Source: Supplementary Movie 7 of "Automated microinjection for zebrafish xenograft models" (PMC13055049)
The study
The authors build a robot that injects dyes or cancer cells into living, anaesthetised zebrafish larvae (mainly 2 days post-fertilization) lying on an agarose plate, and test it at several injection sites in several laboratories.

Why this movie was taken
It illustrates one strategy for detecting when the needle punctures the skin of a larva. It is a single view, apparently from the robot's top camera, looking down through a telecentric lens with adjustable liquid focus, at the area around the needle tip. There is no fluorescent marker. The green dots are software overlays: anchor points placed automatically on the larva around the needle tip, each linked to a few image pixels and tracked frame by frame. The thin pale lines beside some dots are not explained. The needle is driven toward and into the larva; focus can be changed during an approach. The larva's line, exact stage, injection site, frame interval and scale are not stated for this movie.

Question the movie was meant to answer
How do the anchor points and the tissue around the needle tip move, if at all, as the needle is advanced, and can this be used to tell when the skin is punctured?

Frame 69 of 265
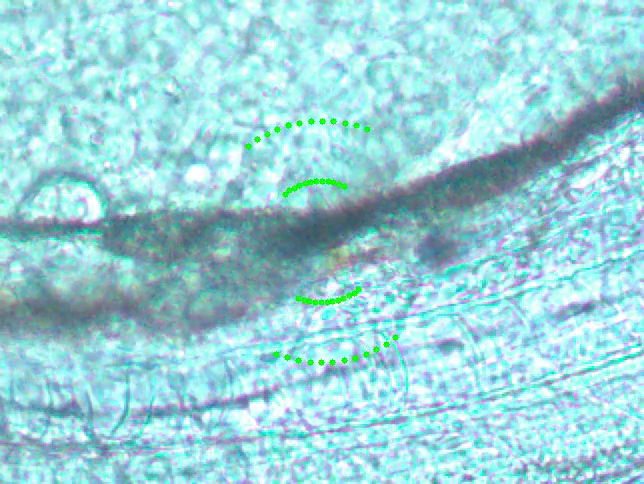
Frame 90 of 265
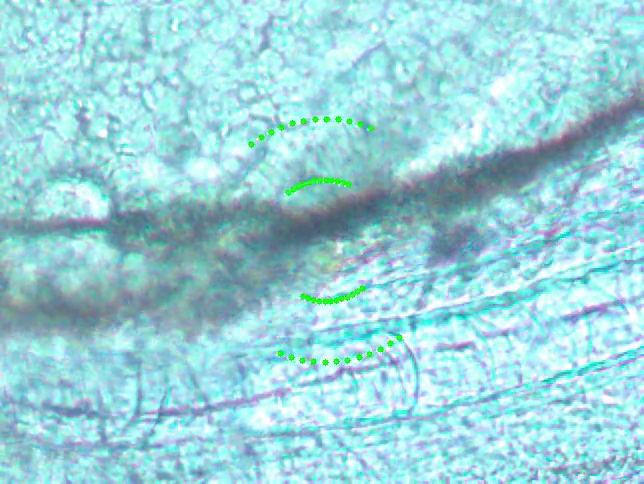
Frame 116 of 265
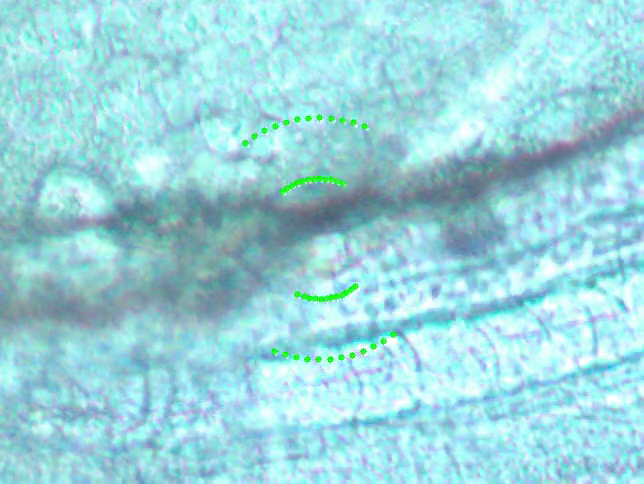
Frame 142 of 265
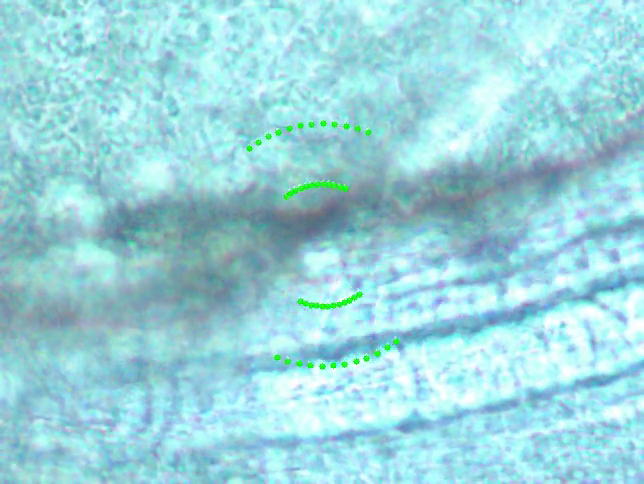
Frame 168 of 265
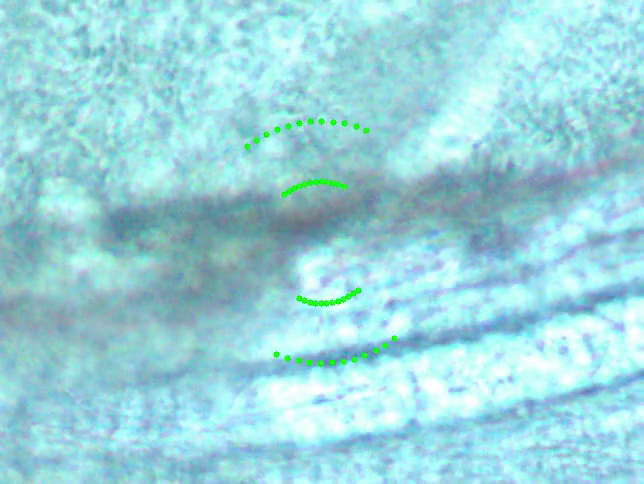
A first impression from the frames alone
A slowly growing dome and streak may be a skin dimple or fold that in-plane anchors miss. Seen: a grey rounded zone around the yolk-side arcs and a pale oblique streak strengthen gradually, keep nearly the same place while the larva creeps past, and weaken sharply at 202. Residual pale tissue then seems to lie farther along the jump direction. Inference: the skin may be indented mainly in depth, bending transmitted light like a lens. This would be loading before release that in-plane tracking cannot see. An out-of-focus needle shaft is the main alternative, although a fixed shaft should not shift with the tissue.

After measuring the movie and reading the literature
Pale streak near needle vanishes at skin jump
In one filmed needle approach to a fish larva, a pale streak beside the needle stands out from its dimming surroundings and is lost in the single frame when the tissue jumps, which could mean that a pressed surface was bending light, but the cause is untested and no other movie repeats it.

When a blunt object presses on a soft, clear animal, its surface bends before it breaks, and a bent surface redirects light. The first reader proposed that a dome and a pale streak beside the needle were such a sign, and that anchor tracking misses it. The tests that would decide this (surface height, shading against needle depth, a non-contact approach in matched light) cannot be run on these movies. The one mechanical test available, whether the release map mirrors the earlier lag, found no correlation (r=0.08, 64 nodes), though matching across the jump is poor.

What is seen, in one jump of one larva: the streak's raw grey falls from 222 to 195 in one frame, 201 to 202, while the reference yolk rises slightly. Fine contrast shows no general focus jump. Only two distinct frames follow, as the rest are a held image.

The gradual strengthening is weaker. Relative to distant yolk the streak rises from about 1.0 to 1.13, but the yolk itself dims; raw streak grey is flat from frame 30, and ridge contrast in single rows stays level or falls. Control points are mixed: two are flat and one rises by 5% without falling at 202. A control strip that overlaps the dome rises and falls like the streak. The streak moves with the tissue until about frame 60 and then back against it. The dome is darkest near frames 91-155, fades before the jump and is not clearly lost at 202. It should not be joined to the streak as one growing structure.

A loaded surface released at 202 remains the best single explanation, at about even odds. A bright rim of the defocusing yolk margin, a liquid meniscus and an out-of-focus shaft remain. The shaft is least likely of these: shafts are dark in transmitted light elsewhere, and the arcs suggest a different axis.

The statement that in-plane tracking cannot see loading is not supported here. Summed over frames, tissue near the tip lags the rest by about 21 pixels, with the caution that fixed overlays can bias this.

It repeats in none of the four other injection movies opened. In Movie 8 a bright cap appears at the largest step instead.

The paper already describes pushing and retraction; Fig. 2I has unlabelled shading in another larva. Dimpling before rupture is known. What remains is one unreported optical change in one event, with its cause untested.

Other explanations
1. Slow defocus and a bright rim beside the dark yolk margin, about 20%. For: yolk sharpness falls steadily, a rim exists in frames 1-20 and moves with the tissue until about frame 60, and raw streak grey is flat afterwards. Against: its later shift opposes the tissue, and it is lost with no general focus change. 
2. Liquid meniscus around the needle, about 15%. For: it would also bend light (the film is inferred). Against: it must collapse in the same frame as the jump. 
3. Out-of-focus shaft, about 10%. For: straight, and it points roughly to the tip region. Against: the arcs' gap axis is about 8 degrees from horizontal and the streak about 50 (that the gap marks the needle is inferred); shafts seen in transmitted light in Movies 8, 11 and 12 are dark, though they can be bright in surface light; it is lost in one frame. Needle withdrawal at 202 is not excluded. 
4. Simple displacement or turning of the larva at 202 carrying bright tissue away, about 5%. For: the jump is large and a weaker maximum lies farther right. Against: the notochord brightness falls too, while it moves only about 21 px. 
Overlay or compression artefact: rejected, as the streak is away from overlays and lasts over 100 frames.

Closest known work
Nearest: PMC13055049 (source; opened), same loading and jump; what is left as new is only the streak's loss at the jump, in one event. PMC6357019 (review; opened): cell deformation during injection tracked in real time by a dimple angle; same dimple idea, but geometry of spherical cells, not shading on a larva. PMC8323825 (opened): rat brain membranes dimple then rupture, measured by force and visible by camera; same mechanics, other tissue and readout. PMC12510664 and PMC10825123 (opened at keywords): zebrafish injection robots that puncture larvae; no dimple shading in the passages. Checks: five searches, other hits seen only as abstracts; no report of this streak found.

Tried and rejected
Small-window jump tracking hit its search limit; repeated with a larger one, still ambiguous near the tip. Load-versus-release correlation: none (r=0.08). Near-tip median jump among accepted nodes was 7.5 px against 9.0 px far away, so this measure does not show a stronger jump near the tip, although single central nodes gave +36 to +39 px at good match. Left-yolk control strip overlapped dome and arcs and behaved like the streak. A check sampled Movie 8 after the approach by an indexing slip; not used, replaced by a check. The a check circle fit caught non-overlay pixels; redone in a check. A yellow-brown spot near (343,253) stays within about 6 px to frame 75 while tissue creeps; probably the needle tip (inferred).

